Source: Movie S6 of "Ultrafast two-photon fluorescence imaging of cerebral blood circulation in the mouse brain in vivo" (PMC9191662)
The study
The authors add an ultrafast line-scanning module (FACED) to a two-photon microscope, film blood flow in the cortex of living mice through a cranial window over left V1, and use it to measure flow speed, vessel shape and red blood cell counts in different vessel types.

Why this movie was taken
It is a demonstration of filming several connected capillaries at once, at two diverging bifurcations (one parent vessel splitting into two daughters) in one field, 26 µm below the dura. The mouse is wild-type C57BL/6J; imaging was by default in awake, head-fixed animals. A dextran-conjugated dye (FITC or Rhodamine B; which one is not stated here) injected into the blood labels the plasma, which appears bright. Red blood cells are unlabelled and appear as dark gaps or shadows. Single greyscale panel, one focal plane, field 60 × 120 µm, acquired at 1,000 frames per second. The printed clock runs from 0.000 to 4.986 s; many file frames are repeats. No scale bar is visible.

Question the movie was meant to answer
How do red blood cells distribute between the daughter capillaries at each bifurcation, and how does their speed compare between branches?

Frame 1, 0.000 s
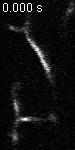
These are capillaries in the superficial cortex of a living mouse. Each is an endothelial tube about as wide as the red cells it carries, so red cells normally pass in single file, deformed and separated by plasma. Dextran-dye fills the plasma but is excluded from red cells, so each passing cell should be a moving dark gap. At a diverging bifurcation, every red cell must enter one daughter or the other. In other microvessels the faster-flowing branch usually receives more than its share of cells, because red cells and plasma do not divide equally. The experiment tests this by counting and timing cells in connected branches at millisecond resolution.

At this instant, one junction joins a long, straight capillary, roughly 4 µm across, to two short arms; the other is a T with a side branch about 30 µm long. The long capillary holds a nearly continuous plasma column, so few or no red cells occupy its brightest stretch. Plasma is bright in the side branch just beside the T and fades farther along, where red cells may be displacing it, although a vessel leaving the focal plane would also dim. A single frame cannot show flow direction, so which vessels are the parents remains open.

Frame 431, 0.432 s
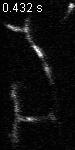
Red cells are passing through the long capillary intermittently, each as a dim gap in the dextran-filled plasma. The column, almost unbroken at 0.000 s, now carries a gap about 7 µm long partway along, close to the length of one deformed red cell, and a fainter one nearer the upper junction. Similar gaps came and went during the interval while the vessel's course stayed the same, which fits cells in transit.

Followed every 9 ms, the gaps move toward the upper junction at about 1.4 mm/s, so the long capillary is the parent there. Gaps in the left arm move away from that junction at about 0.8 mm/s, so this arm is a daughter. It holds roughly twice as many cells per micron as the parent, as it would if most cells entered it and slowed down.

Plasma beside the T fluctuates as cells pass. Both limbs of the T carry cells outward at about 1.1 mm/s, while gaps in the side branch move toward the T, which makes the branch the parent. Its far part stays dim throughout, which fits depth, apart from a plasma patch at its tip. A faint trace between this tip and the long capillary suggests an out-of-focus connection.

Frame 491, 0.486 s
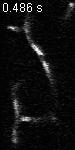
Red cells are now arriving in a burst, about one per 20 µm of the long capillary. At 0.486 s a dark gap of about 4-5 µm, probably one deformed cell, separates two dextran-filled plasma stretches of roughly 12 µm each, with another dim stretch closer to the upper junction. At least five different cells can be followed during these 54 ms, so plasma stretches are only about two cell lengths here.

Each gap advances 10-15 µm toward the upper junction every 9 ms, or about 1.1-1.6 mm/s, brisk for a capillary. The cell now midway, for example, was about 10 µm farther from the junction nearly two body lengths behind its leader 9 ms earlier. Neighbouring cells shift together, which one moving train explains and flow the other way does not.

The left arm at this junction loses plasma signal at its mouth, having been filled at 0.432 s, so a cell is probably entering it. Dim stretches there step outward more slowly, about 6 µm per 9 ms, as the train passes into this daughter. Plasma in the T's limbs also regroups as cells leave the side branch.

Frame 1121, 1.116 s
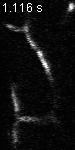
Red cells keep passing through both bifurcations at irregular intervals, with no sign of a stall or a change in vessel course over these 630 ms. The long capillary alternates between plasma columns of up to about 30 µm with no clear gap and columns broken by a cell-sized dim stretch, as now. Cells averaged about one per 40 µm and moved toward the upper junction at about 1.6 mm/s, so roughly 40 arrived each second.

The left arm carries cells outward at only about 0.8 mm/s, but they are about twice as dense there. Its flux therefore roughly matches the parent's, so nearly all the arriving cells probably enter this arm. Its dim core is now flanked by two thin plasma lines, and the side branch beside the T looks similar. These are probably red cells gliding inside a thin plasma sleeve, which in other capillaries lubricates passage past the endothelial glycocalyx.

A short break in the plasma where the upper limb meets the T is probably a cell that has left the side branch, because flow runs toward the T in the branch and outward in both limbs. The faint trace joining the long capillary to the side branch's tip has recurred.

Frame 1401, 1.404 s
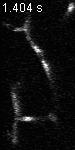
Red cells still reach these capillaries unevenly. The long capillary shows almost unbroken plasma at several moments in this interval, then ends it carrying two cells, one partway along in a clear gap about 5-6 µm long and one in a fainter dim stretch just below the upper junction. Roughly 9 µm of plasma separates them. Both moved about 16 µm toward the junction in the last 9 ms, and the leader made a similar step before that, so close neighbours travel together at about 1.6-1.8 mm/s.

The dim cores in the left arm and the side branch gave way to filled plasma within about 100 ms, as passing sleeved cells would do and a fixed lumen feature would not. The side branch dimmed and refilled once more. The outer left arm has now thinned to a faint plasma line, probably around a cell on its way out, since gaps in this arm move away from the junction at about 0.9 mm/s.

The side branch's tip repeatedly shows a separate plasma patch beyond the dim stretch. Blood runs from this end toward the T, so the patch probably marks where the branch is supplied from another depth.

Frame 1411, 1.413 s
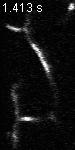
Red cells clear these capillary segments within milliseconds, travelling toward the upper junction. The long capillary's clear mid-length gap has gone after 9 ms, leaving about 26 µm of unbroken plasma behind it, and a dim stretch now lies just below the junction. The mid-capillary cell has moved into that stretch, a step of about 17 µm or 1.9 mm/s, slightly faster than the steps of about 16 µm that brought it here. That makes the long capillary the parent at this junction.

The leading cell, which lay just below the junction at 1.404 s, has left the long capillary. It should now be in or near one of the short arms, but a single step of this size does not show which one it took.

The left arm has refilled with plasma along its outer part, so the cell inferred there has moved on. A dim break remains between this arm and the long capillary, where the leading cell could be. The side branch stays plasma-bright beside the T, so no cell is evident as its blood reaches the branch point.

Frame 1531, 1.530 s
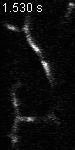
Red cells keep crossing both bifurcations singly and irregularly, and flow in the long capillary has slowed sharply. A cell seen at 1.431 s covered about 20 µm in 9 ms, or 2.2 mm/s. The next, midway at 1.494 s, had advanced only 6-8 µm per 9 ms, and a third, which forms the midway gap of about 5-7 µm now, also moved at 0.4-1.0 mm/s over the last two steps. All moved toward the upper junction, so three cells, not one stalled cell, produced the successive gaps. A slowing this fast could be one phase of a heartbeat-driven oscillation, although breathing or cell traffic elsewhere could also contribute.

The dim 12 µm stretch just below the upper junction filled with plasma within 18 ms because the cell there moved on. As it cleared, the left arm dimmed near its mouth, as if the cell entered this arm.

A cell now probably sits at the left arm's mouth again, where plasma is broken, while plasma runs continuously from the long capillary into the upper arm. The side branch beside the T dimmed and refilled twice and is dimmer again, which fits successive cells heading into the T.

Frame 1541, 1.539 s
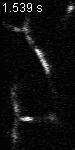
Red cells in the long capillary are travelling toward the upper junction, which makes it the parent there. At 1.530 s a cell-sized gap sat midway; 9 ms later it is about 10-11 µm nearer the junction, continuing the slower steps of the preceding 18 ms. The plasma column below it, roughly 22 µm long, shifted by a similar amount, with its length little changed. One train of cells and plasma moving at about 1.2 mm/s explains both, so flow is picking up again. The column's new abrupt lower end marks the next cell arriving.

The left arm's mouth has refilled with plasma while its outer part has dimmed. The cell at the mouth at 1.530 s has moved about 7 µm outward, or 0.8 mm/s, so blood leaves the junction through this daughter, more slowly than it arrives. That is one cell whose entry into the left arm can be followed, not yet a share.

Plasma has also refilled the side branch beside the T, so the cell that dimmed it has probably passed into the T, with another dim stretch farther back in the branch.

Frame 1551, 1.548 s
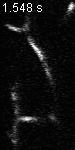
Blood in the long capillary continues toward the upper junction. The dextran-filled column seen at 1.539 s has moved about another 11 µm in 9 ms, with its length still about 21-22 µm. The dark break ahead of it, a red cell, has advanced to the junction's mouth. Flow the other way would need different cells and plasma to mimic this train at each step.

Behind the column, the next cell has moved up from the vessel's fading lower end and now lies about 30 µm from the junction, a step of roughly 13 µm. The weaker plasma behind it is therefore partly the usual dimming toward that end, where the vessel probably leaves the focal plane.

Plasma now fills about 12 µm of the left arm, including the outer part that was dim, so the cell followed there has gone outward. This leaves the arm clear just as another cell arrives. The upper arm stays fainter, and which daughter the waiting cell will enter cannot yet be told.

The side branch's plasma beside the T has lengthened as the dim stretch farther back disappeared, which fits another cell delivered into the T.

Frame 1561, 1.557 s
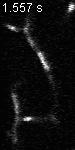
Red cells continue toward the upper junction, and one has now entered the left arm. The cell waiting at the junction's mouth at 1.548 s is no longer in the long capillary; plasma is instead broken about 5 µm into the left arm, while dimmer plasma connects the long capillary to the upper arm. The same cell can be traced back along the long capillary for some 45 ms, so its path from parent to daughter is clear, although one cell is not a share.

The cell behind it has moved about 13 µm toward the junction in 9 ms, to roughly 17 µm from it, so speed has risen slightly to about 1.4-1.5 mm/s. The leading plasma column has compacted into the dimmer upper part of the vessel as it went, and the brighter column below it now lies between this cell and another that has just appeared.

Plasma now fills the T's upper limb, while a break at the side branch's mouth is probably a cell about to reach the T. Faint plasma runs to the branch's tip and up toward the long capillary, where a connection probably lies below or above the focal plane.

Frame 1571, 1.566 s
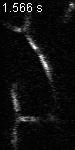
Red cells still move toward the upper junction, and they are speeding up. The short dark gap now separating plasma columns of roughly 13 and 24 µm is not the cell seen in almost the same place 9 ms ago. It is the next cell, which has advanced about 18 µm, or 2.0 mm/s. The cell that was there has moved about 16 µm to the junction's mouth. Successive steps since 1.530 s thus rise from about 1.2 to nearly 2 mm/s within 36 ms, following the slow phase just before. An oscillation this quick could be driven by the heartbeat, since local vessel tone changes much more slowly.

In the left arm, the mouth has refilled with plasma while the outer part has dimmed: the cell that entered at 1.557 s has moved about 7 µm outward, near 0.8 mm/s. This daughter therefore carries cells at roughly half their speed in the parent.

The side branch's mouth has also refilled, with a dim core a little farther back, where the next cell is approaching the T. The fresh break just above the T is probably the cell that was at the mouth, now entering the upper limb.

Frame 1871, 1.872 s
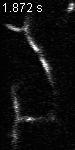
Red cells continue to pass through both bifurcations one or two at a time, with no stall over these 306 ms. The long capillary filled with unbroken plasma at 1.620 and 1.719 s and now carries a gap of about 6 µm, probably one deformed cell, near where a gap lay at 1.566 s. The refilling rules out a lodged cell or fixed constriction. Followed every 9 ms, cells moved toward the upper junction at about 1.6 mm/s on average and outward along the left arm at about 0.8 mm/s.

Faint plasma ran from the long capillary's lower end to the side branch's tip at 1.719 s, which supports a connection. However, cells in the side branch move toward the T at about 2 mm/s, and those in the long capillary move away from the tip. Blood therefore leaves the tip in both directions, so the link cannot simply put the two bifurcations in series. A third vessel, probably rising or descending to the tip, more likely feeds both.

The left arm repeatedly dimmed and refilled, so it receives cells often, at about the rate they arrive down the parent. The upper arm is faint and shows no clear cell. The side branch's mouth is dim again, probably around another cell.

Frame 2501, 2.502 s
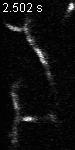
Red cells are sparse in the long capillary and reach it unevenly, and they keep passing through both bifurcations with no stall over these 630 ms. The long capillary carries a mid-length gap at 1.971 s, shows none at 2.079, 2.187 or 2.286 s although other cells pass between those moments, carries one farther from the upper junction at 2.394 s, and now shows two probable cells on either side of a plasma column of about 16 µm.

Cells average about one per 45 µm, so they occupy roughly 15% of the visible length. In superficial-to-middle cortex of other awake mice, capillary line density averaged about 37%, with a range of 9-64%, so this vessel is cell-poor (PMC6636997). Cells move toward the upper junction at about 1.6 mm/s, giving a flux near 35 per second, close to the 42 per second average in that study. Fast transit compensates for wide spacing.

The left arm carries cells outward at about 0.9 mm/s and more densely, so its flux is also near 35 per second; nearly all cells seem to enter it. The left arm and side branch both show paired thin plasma lines at 2.187 s and later refill, again fitting cells in plasma sleeves.

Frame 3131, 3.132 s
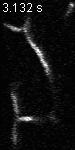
Red cells keep crossing both bifurcations at about the same low, irregular density, with no stall over these 630 ms. The long capillary holds plasma with no clear mid-length gap at 2.601 s. It then carries one probable cell at each of the next four moments: a diffuse dim stretch at 2.709 and 2.916 s, and a sharp gap of about 5-8 µm at 2.817 and 3.024 s. Now it is again an unbroken plasma column of nearly 30 µm. The diffuse stretches may be cells that fill less of the lumen, leaving more plasma beside them. The average is one cell per 45-50 µm, moving toward the upper junction at about 1.8 mm/s.

At 2.817 s the left arm and side branch both lose plasma signal, as passing cells would cause, then recover. The side branch's mouth is now filled right up to the T, so cells explain at least some of its earlier dimming.

The left arm still carries cells outward at about 0.9 mm/s, half the parent's speed and about twice its density, so it takes nearly all of them. The upper arm stays faint with no recognisable cells. At the T, both limbs carry cells outward, at about 1.3 mm/s in the upper and 1.0 mm/s in the lower.

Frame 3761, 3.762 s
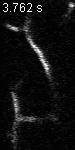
Red cells have become scarcer in the long capillary while still passing through neighbouring branches. None of the sampled moments shows a clear mid-length gap. Plasma thins just below the upper junction at 3.447 s, probably around a cell, and at 3.231 s the column ends early at its lower end. Now plasma runs almost unbroken for about 35 µm. Cells do pass between these moments, but at only about one per 60 µm, roughly a fifth fewer than in the preceding interval, so the scarcity is not only sampling chance.

The left arm is dim or hollow at 3.231, 3.339 and 3.546 s and now has a plasma break of about 4 µm at its mouth, each probably a cell. The long capillary feeds this arm, where cells travel at about 1.0 mm/s instead of roughly 1.6 mm/s, so each stays in view longer and the arm looks busier. Its cell density has in fact fallen as well, as it should if supply through the parent has dropped.

The side branch shows a dim core at 3.546 s and now paired plasma lines, fitting successive sleeved cells that move toward the T.

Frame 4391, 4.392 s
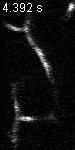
Red cells are still scarce in the long capillary, though they have not stopped. Plasma dims in its upper third at 3.861 s, fills the lumen at 3.969 and 4.077 s, is interrupted midway by a probable cell at 4.176 and 4.284 s, and now thins again below the upper junction. Across the whole interval, cells average only about one per 95 µm, less than half their density in the first second, and stretches of up to seven successive 9 ms samples show none.

The cells that do come move faster, toward the upper junction at about 2.0 mm/s, so flux has fallen less than density, to roughly 20 per second. Fewer cells in a narrow tube offer less resistance, which could let plasma run faster, but a change in upstream pressure or branching would also fit.

The left arm follows its parent: cells there are sparser and move outward at about 1.2 mm/s. Two fine plasma lines at its mouth may outline a sleeved cell, although plasma there is not clearly interrupted.

The side branch keeps a bright plasma column of about 12 µm beside the T from 4.176 s onward, but cells still passed between those moments at about the previous density. A gap in the T's upper limb is probably a cell moving away from the T.

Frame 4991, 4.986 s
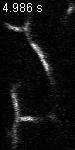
Red cells keep crossing both bifurcations to the end of the recording, sparsely in the long capillary and without any visible stall. This vessel carries a probable cell in its upper half at 4.491 s, shows no clear break at the sampled moments from 4.590 to 4.887 s, and now has a dim stretch of about 9 µm below the upper junction, probably one or two cells, ahead of roughly 27 µm of plasma. Cells average about one per 75 µm and move toward the junction at about 2.0 mm/s, so the fast, cell-poor state persists.

The left arm is mottled at 4.590 s, loses plasma at its mouth at 4.689 s, refills, then shows paired plasma lines and a small dim core, again fitting sleeved cells. It still carries them outward at about 1.1 mm/s, and at a flux close to the parent's.

The side branch dims at 4.491 and 4.590 s and shows paired lines at 4.788 s, so cells still pass toward the T, but about a third less densely than in the preceding interval.

Flow through both junctions is therefore continuous and keeps its direction, while the number of cells delivered varies. The upper arm still shows no recognisable cells; its faintness could hide some, so its cell speed remains unknown.

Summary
In these superficial cortical capillaries, red cells travel through endothelial tubes about as wide as themselves, separated by dextran-labelled plasma. At a diverging bifurcation each cell must enter one daughter, so local flow and the order of arrival shape how cells are shared out.

Flow kept its direction throughout. Cells in the long capillary moved toward the upper junction at about 1.6 mm/s on average; one could be followed from 1.503 s, into the left arm at 1.557 s and outward at 1.566 s. Cells in the side branch moved toward the T and left through both of its limbs. I saw no lasting stall and no clear change in vessel course.

Cell supply was irregular. Cells came in a burst at 0.432-0.486 s, about one per 20 µm, and averaged about one per 45 µm to 3.1 s. They then thinned to about one per 95 µm at 3.8-4.4 s and one per 75 µm at the end. Speed rose to about 2.0 mm/s, so flux fell less than density did. Speed also changed within tens of milliseconds, from about 2 mm/s near 1.43 s to below 1 mm/s near 1.5 s and back to 2 mm/s by 1.566 s.

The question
At the upper junction, the long capillary is the parent. It delivered about 31 cells per second, and the left arm carried about 30 per second outward, so the left arm took nearly all of them (ratio 0.96, roughly 0.86-1.08). Of 101 sampled sightings of a cell approaching the junction, 93 were followed by a gap in the left arm, although other cells already there account for some. The upper arm showed no clear cells. It is faint, so a small share, perhaps a tenth or two, cannot be excluded. Cells slowed from about 1.6 mm/s in the parent to 0.9 mm/s in the left arm, where they were about twice as dense.

At the T, the side branch is the parent, with cells moving at about 2.0 mm/s. The upper limb carried them at about 1.2 mm/s and the lower at about 1.1 mm/s. Both received cells, in broadly comparable numbers; dim signal prevents an exact split. Similar speeds in sister branches are common at diverging capillary bifurcations in mouse cortex (PMC6750893). The upper arm's speed at the other junction could not be measured.

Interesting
1. The upper junction separates cells from plasma: plasma fills the upper arm, but nearly all cells take the left arm. Red cells tend to enter the branch with higher flow (PMC5114676), which may apply here if the left arm carries more. Confidence is high that the split is uneven and low for the cause. Measuring plasma speed in the upper arm, for example with fluorescent beads, would test it.

2. Blood leaves the side branch's tip in two directions. Brightness at the tip foreshadows brightness in the side branch by about 9 ms and midway along the long capillary by about 27 ms. A third vessel probably feeds both there, so the two bifurcations lie in parallel, not in series. Confidence is moderate. A z-stack should show the feeder.

3. Speed in the long capillary oscillates at about 6.6 cycles per second. This may be the heartbeat, although awake mice in another study had 8.1-10.6 beats per second and isoflurane slowed them by 20-25% (PMC12822393). Confidence is moderate for the rhythm and low for its source. A simultaneous heart recording would test it.

4. Plasma often outlines a dim core in the left arm and side branch, as at 2.187 s. Cells may glide inside a plasma sleeve, perhaps bordering the glycocalyx. Confidence is moderate for the sleeve and low for the glycocalyx; labelling and enzymatically thinning it would test this.

